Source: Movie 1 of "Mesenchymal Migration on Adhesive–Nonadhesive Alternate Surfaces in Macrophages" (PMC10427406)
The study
The authors place freshly isolated mouse peritoneal macrophages on glass micropatterned with fibronectin (FN, adhesive) and PEG (protein-repelling, routinely used to resist cell adhesion), and film their behaviour.

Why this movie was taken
It is the basic description of untreated cells on these patterns. Four panels, each with its own clock in minutes. Top (Part I, single cell): left, triangular lattice of FN islands (35 µm across, 40 µm gaps in the related figure), bar 20 µm; right, FN stripes (20 µm wide, 40 µm gap in the related figure), bar 10 µm. Bottom (Part II, wide field): left, stripes with 40 µm PEG gaps, bar hard to read, probably 50 µm; right, 80 µm PEG gaps, bar 20 µm. Grey is transmitted light showing the cells. Red marks the islands or stripes, presumably dye-labelled FN shown in red; grey areas between are PEG. All clocks start at 0; the last frame reads 415, 215, 1380 and 165 min (top left, top right, bottom left, bottom right). The frame interval is not stated.

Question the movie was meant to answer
How do macrophages behave, in shape and position over time, on surfaces that alternate between FN and PEG, with different patterns and gap widths?

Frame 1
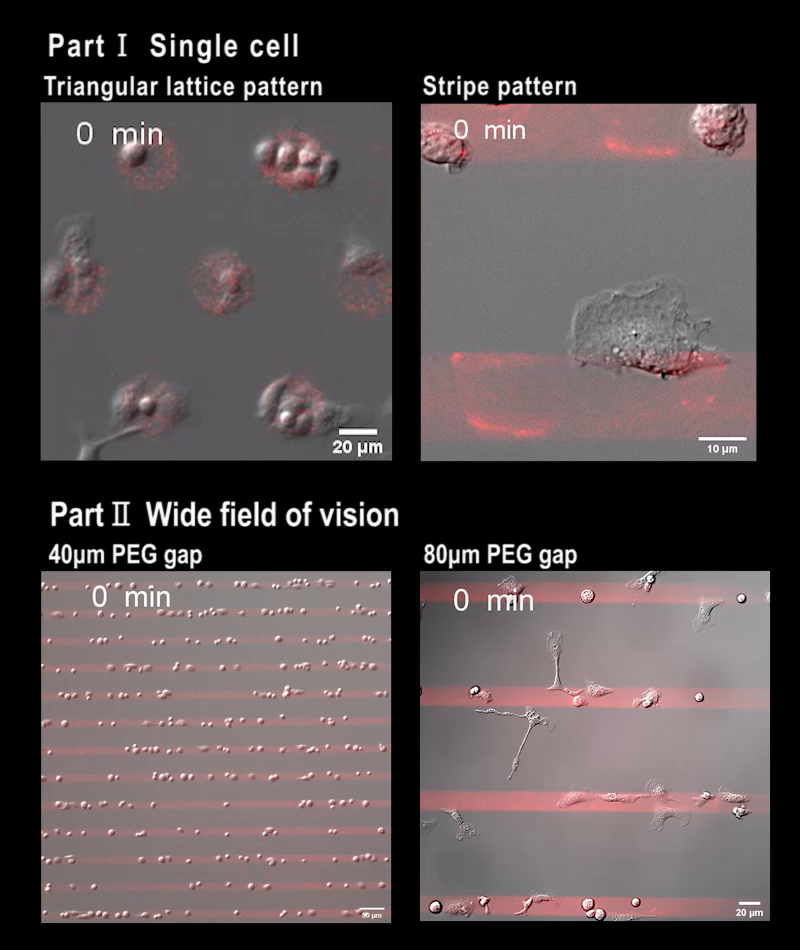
Macrophages freshly isolated from the mouse peritoneum are meeting a surface that offers footholds only in places. On fibronectin, macrophages generally attach through integrins coupled to actin, then spread by pushing out thin lamellipodia. PEG resists protein adsorption and should give integrins little to hold, so a purely adhesion-guided cell ought to stay on the islands or stripes. The experiment tests whether these cells obey that rule, and how gap width and pattern affect them.

In the 40 µm-gap wide field, they obey it: nearly all cells are small, round and lined up on fibronectin, as expected of cells that have attached but hardly spread. On the lattice, rounded cells crowd several islands, though a few already extend past the island edge.

Elsewhere the boundary is already being crossed. In the single-cell stripe view, one macrophage keeps its lower margin on fibronectin while a broad, ruffled lamella and most of its body lie over PEG. In the 80 µm field, one cell sends a stalk with a flattened end into the gap, and another lies mostly on PEG with two long, thin processes. These panels therefore probably began later after plating, so their zero times are not equivalent. Whether the cells truly adhere to PEG cannot be judged yet.

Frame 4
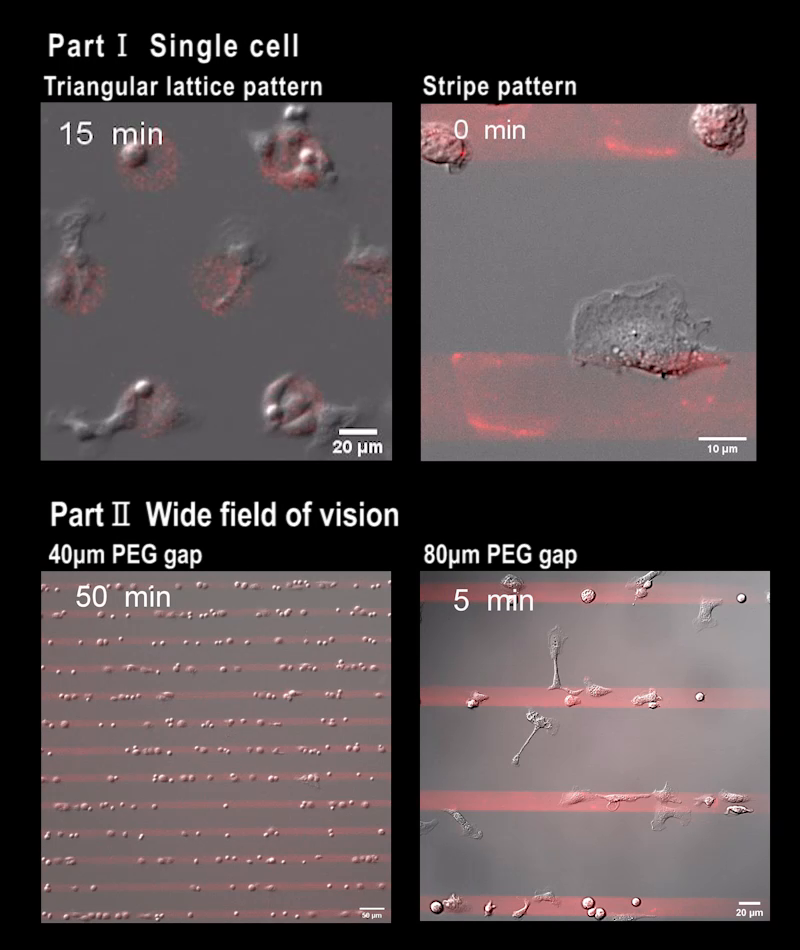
Some macrophages are now moving onto PEG as the movie plays. On the lattice, the cell on the central island elongates and within 15 min carries much of its body past the island edge. From the lower-left island, the thin process seen earlier has become a thicker, bent extension, as if cytoplasm is flowing into it. Actin-driven protrusion probably leads, with myosin contraction drawing the body after it.

In the 80 µm gap, the cell with two long processes withdraws the one running beside the fibronectin stripe, roughly 50 µm within 5 min, and shortens the other, while its body stays on PEG. Such fast loss suggests a tip released under tension, so some hold may be weak and temporary; what anchored it is not visible.

After 50 min in the 40 µm field, most macrophages remain on fibronectin. Some flatten, and one spreads a ragged lamella past the stripe edge. The single-cell stripe clock has not advanced.

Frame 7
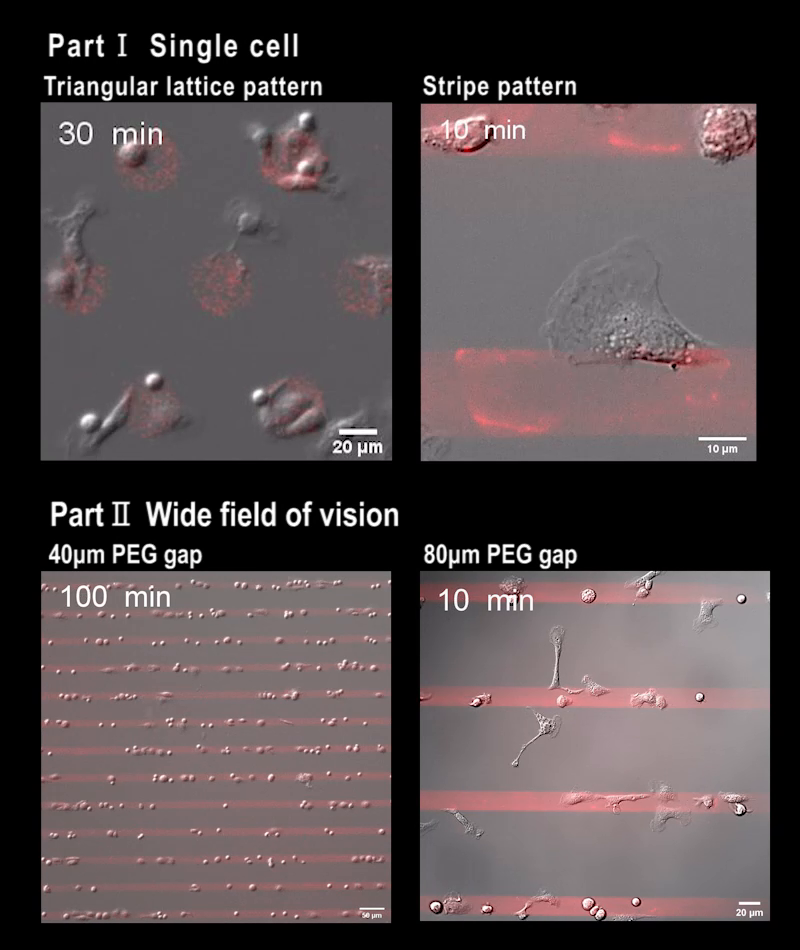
A macrophage now leaves fibronectin almost completely for PEG. On the central lattice island, the cell first pulls its tail off the far side, then draws its body past the edge. By 30 min the body sits on PEG within a thin, fan-like lamella, joined to the island only by a fine strand, probably a retraction fibre. Fibronectin seems to act as the rear anchor here, while the front finds some hold or support on PEG.

In the stripe view, the ruffled lamella thins, smooths and reaches roughly 8 µm farther into the gap in 10 min. Its concave flank, stretched down to fibronectin, suggests contractile tension against that anchor.

Not every advance lasts: by the lower-left island, the branched extension loses its far arm between 25 and 30 min and a rounded body appears nearer the island. My earlier "cytoplasm flowing in" is uncertain, since this could be a second cell rounding up.

In the 40 µm field, macrophages still keep largely to fibronectin at 100 min.

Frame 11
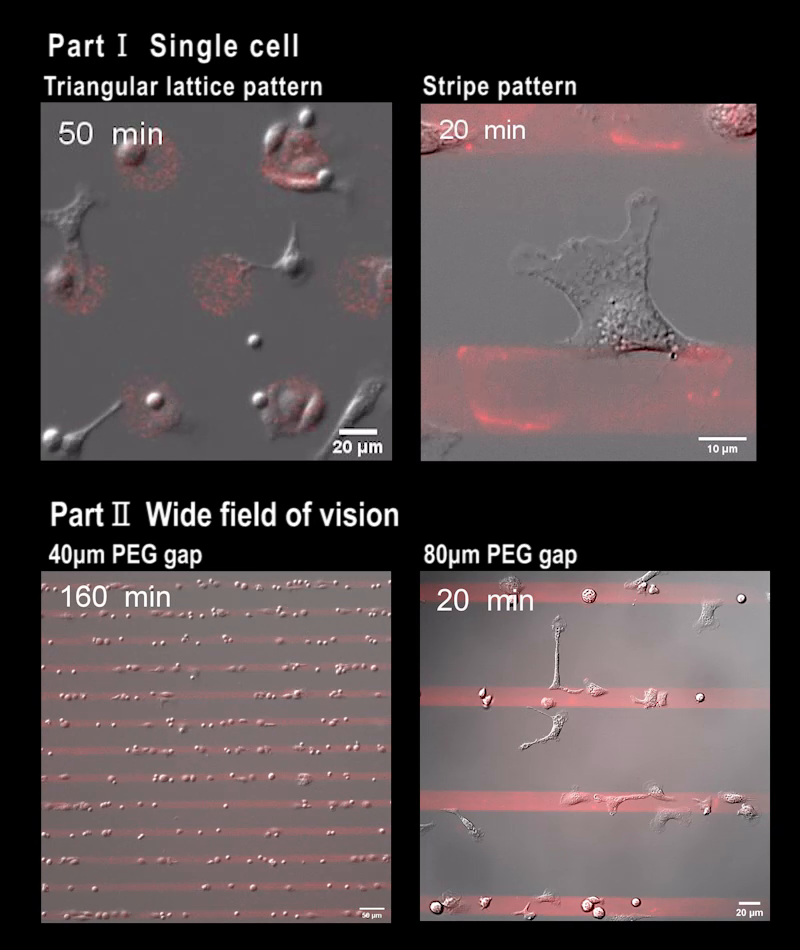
The macrophages are now stretching between a foothold on fibronectin and a front out on PEG, and fibronectin holds longest. The central lattice cell moves its body about 30 µm in 20 min, while its strand lengthens and straightens from a small branched foot on the island. That suggests a drawn-out, tensioned tail more than the simple retraction fibre I proposed. Its fan-like lamella is lost by 45 min, and a spike then points back to where the body had been. The spike could be membrane briefly held on PEG or a new protrusion. Near the lower-left island another body lies on PEG, its tail thinning but still reaching the island edge.

In the stripe view, the broad lamella splits into two arms. One advances about 10 µm, to within 8 µm of the opposite stripe, as the edge between them draws inward. Concave margins suggest contraction between points of hold, making some grip on PEG likelier, though not proven.

At 160 min, macrophages in the 40 µm field still largely keep to fibronectin.

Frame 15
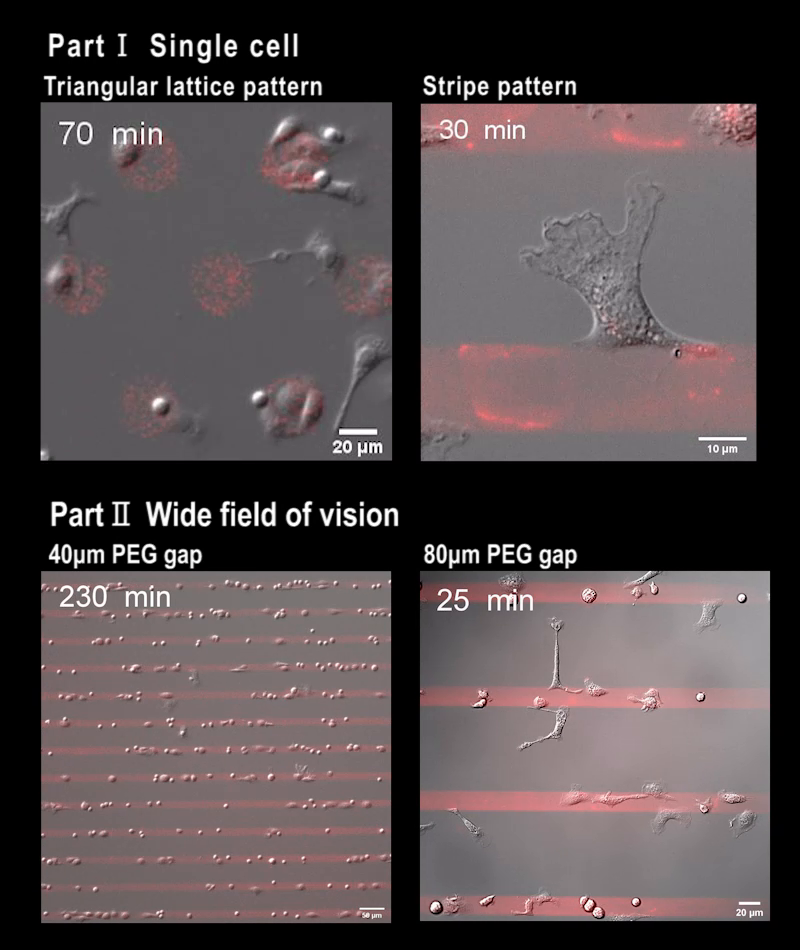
The macrophages' fibronectin anchors are now giving way before their hold on PEG does. On the lattice, the central cell's rear foot peels off the island after 60 min and becomes a small knot travelling about 20 µm toward the body, leaving only a fine fibre behind. The body does not recoil. It puts out a new ruffled margin and comes close to the next island, so something on the PEG side probably holds it, which weakens my earlier "fibronectin holds longest". The lower-left cell loses its island contact and leaves view within 5 min, while another, at lower right, advances about 20 µm over PEG, trailing a long tail.

In the stripe view, lamella refills the space between the arms, then splits again, and the longer arm comes within about 5 µm of the opposite stripe. Repeated probing seems likelier than steady extension.

In the 80 µm field, one cell slips off its stripe and spreads on PEG. By 230 min only a handful in the 40 µm field have entered gaps.

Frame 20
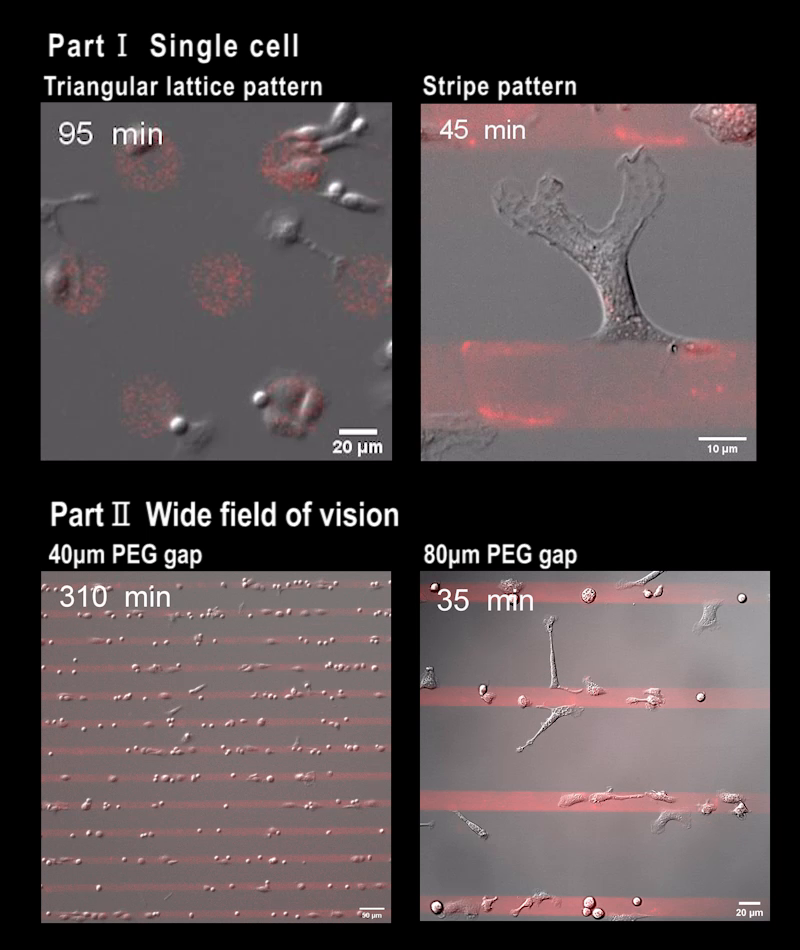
A macrophage has now bridged the gap. In the stripe view, one arm reaches the edge of the opposite fibronectin stripe between 40 and 45 min, while the base stays on the original one. The other arm ruffles and reshapes as the cleft deepens, and the body narrows to a neck, consistent with contractile tension along both arms. Whether the new contact can bear load is not yet known.

Touching fibronectin need not capture a cell. On the lattice, the central cell loses its last fibre to the old island between 75 and 80 min, rounds up, and then reverses. Its body moves about 20 µm over PEG away from the neighbouring island, drawing out a beaded tail that still ends at that island's edge. The former front has probably become the rear, so polarity is re-set while the cell is off fibronectin.

Traffic also runs the other way: in the 80 µm field, a macrophage spread on PEG contracts and returns to a stripe edge within 10 min. At 310 min most cells in the 40 µm field remain on fibronectin.

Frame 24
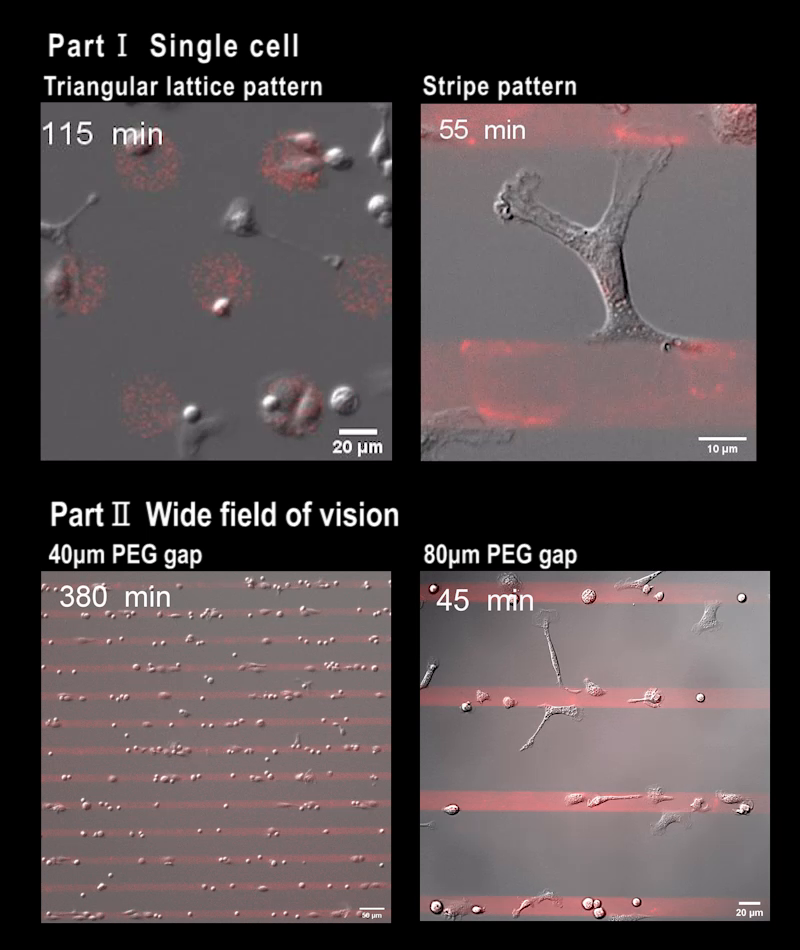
The bridging macrophage is turning its new contact into a likely anchor. Between 45 and 50 min its leading arm thins, straightens and reaches onto the opposite fibronectin stripe. The side arm loses much of its broad lamella and gathers into a thick, ruffled tip. This suggests that the contact bears tension and favours one front, though the base has not released.

On the lattice, the reversed macrophage keeps crawling over PEG, about 25 µm in 20 min. Its tail draws out to some 50 µm, while the terminal knot barely shifts and now lies just off the fibronectin edge. That points to some hold on PEG, although a fine link to the island could be invisible.

Other cells retreat. In the 80 µm field, an elongated cell on PEG is replaced within 5 min by a rounded one at the stripe edge, probably the same cell contracting back. Most cells in the 40 µm field still occupy fibronectin at 380 min.

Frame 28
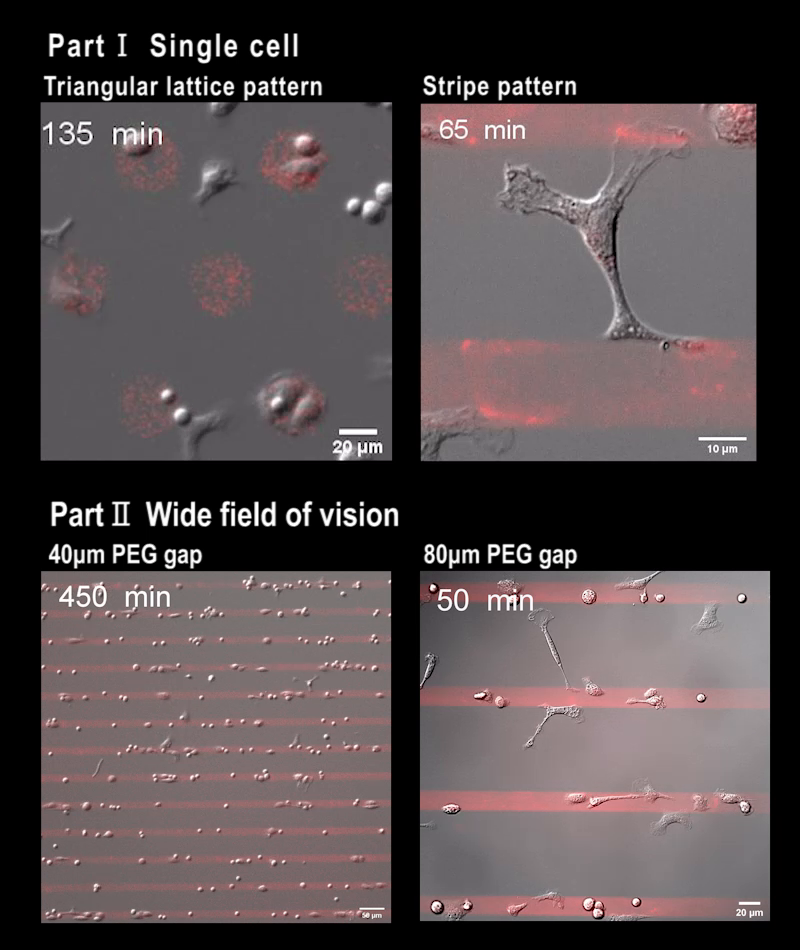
The bridging macrophage is now converting its new contact into a spread foothold and shifting its mass toward it. Between 55 and 65 min, the leading arm fans out over roughly 15 µm along the opposite fibronectin stripe, while the lower body thins to a narrow neck and its base shrinks without releasing. The side arm keeps ruffling, so this cell has not fully committed to one front. The likely mechanism is integrin capture at the new stripe with myosin contraction pulling cytoplasm toward the fork.

On the lattice, the reversed macrophage loses its long tail between 120 and 125 min, leaving no visible link to any island. It does not simply round up or drift: it elongates, crawls about 20 µm farther across PEG, quickest just after the release, and extends new spiky margins. This makes some traction on PEG considerably likelier, perhaps through non-integrin contacts.

In the 40 µm field, a few more stretched cells occupy gaps by 450 min, but most remain on fibronectin. The 80 µm field changes little.

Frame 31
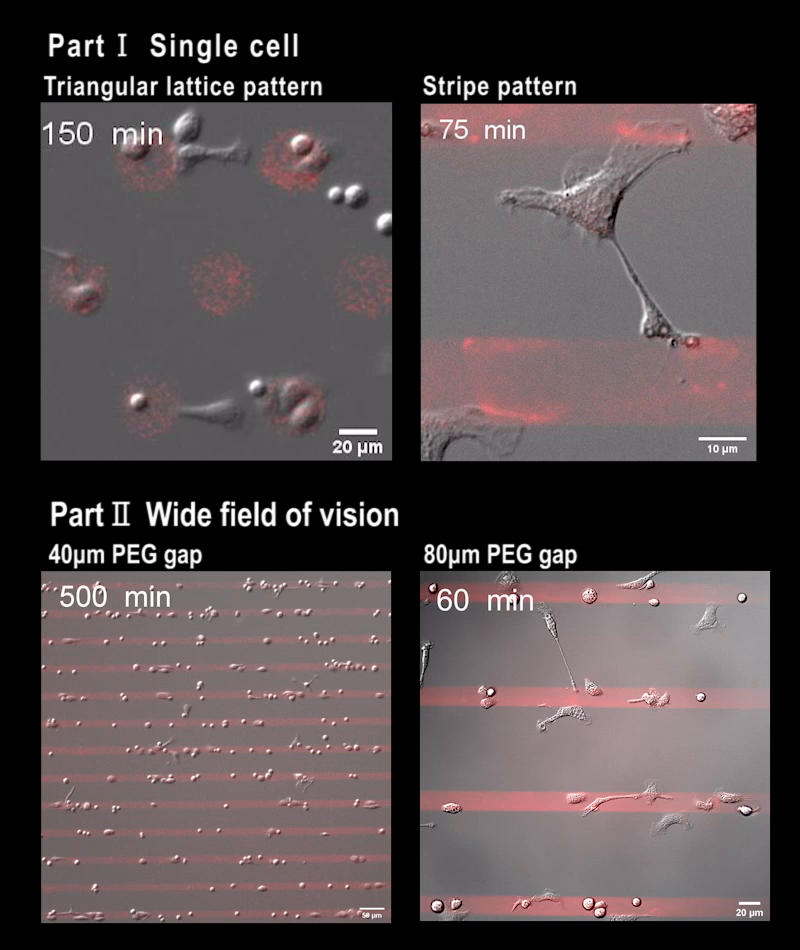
The bridging macrophage is now committing to the far stripe. Between 65 and 75 min, its body gathers at the fork behind a widening lamella on that fibronectin, and the ruffled side arm narrows to a taper. The lower neck becomes a thin, straight tether, and the old base peels inward to a compact, beaded foot at its stripe's edge. This fits contraction drawing cytoplasm forward while the rear adhesion yields slowly; it has not released.

On the lattice, the reversed macrophage regains fibronectin. It crawls over PEG, then between 145 and 150 min stretches to nearly 40 µm, with one end broadened on the upper-left island's edge and the other a few micrometres short of its neighbour. PEG thus served as a crossing, though capture is not yet certain. Between the lower islands, another macrophage withdraws one leg and realigns, its tapering tail reaching an island edge.

By 500 min, most cells in the 40 µm field still occupy fibronectin.

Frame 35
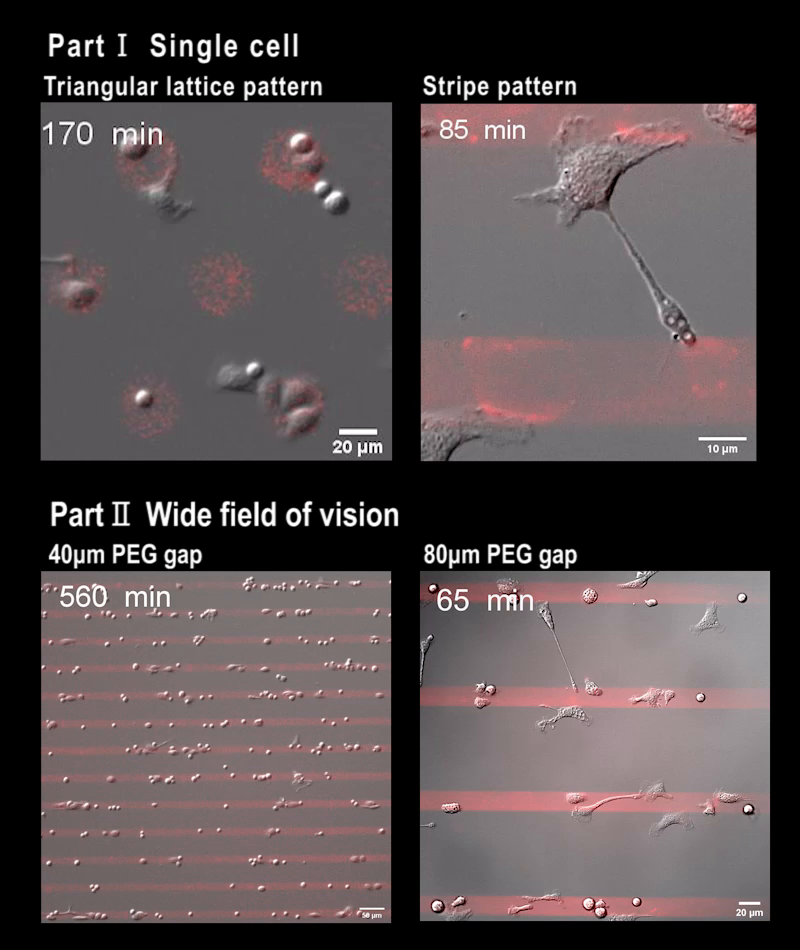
The bridging macrophage is moving its mass onto the far stripe while its old anchor slowly fails. Between 75 and 85 min the body advances onto that fibronectin's edge, new lamella opens beside the first foothold, and the side arm shrinks to a short spike. The beaded rear foot narrows to a teardrop held at one point, as expected if contraction peels its adhesions from the margins. It still has not released, so detachment now probably limits the crossing.

In the 80 µm field, a second macrophage attempts the same bridge across twice the distance. By 65 min its front has reached the edge of the far stripe, while a thinning tail of some 60 µm still ends on the first.

On the lattice, the reversed macrophage turns away from the second island. Its arm toward that neighbour is gone by 165 min, while the body slips around the first island's edge and pushes ruffles back onto PEG. It stays tethered rather than captured. Between the lower islands, the other macrophage loses its tail, rounds up by 160 min, then extends away from the nearby occupied island, again repolarising on PEG.

In the 40 µm field, several stretched cells have left the gaps by 560 min, so many excursions are temporary.

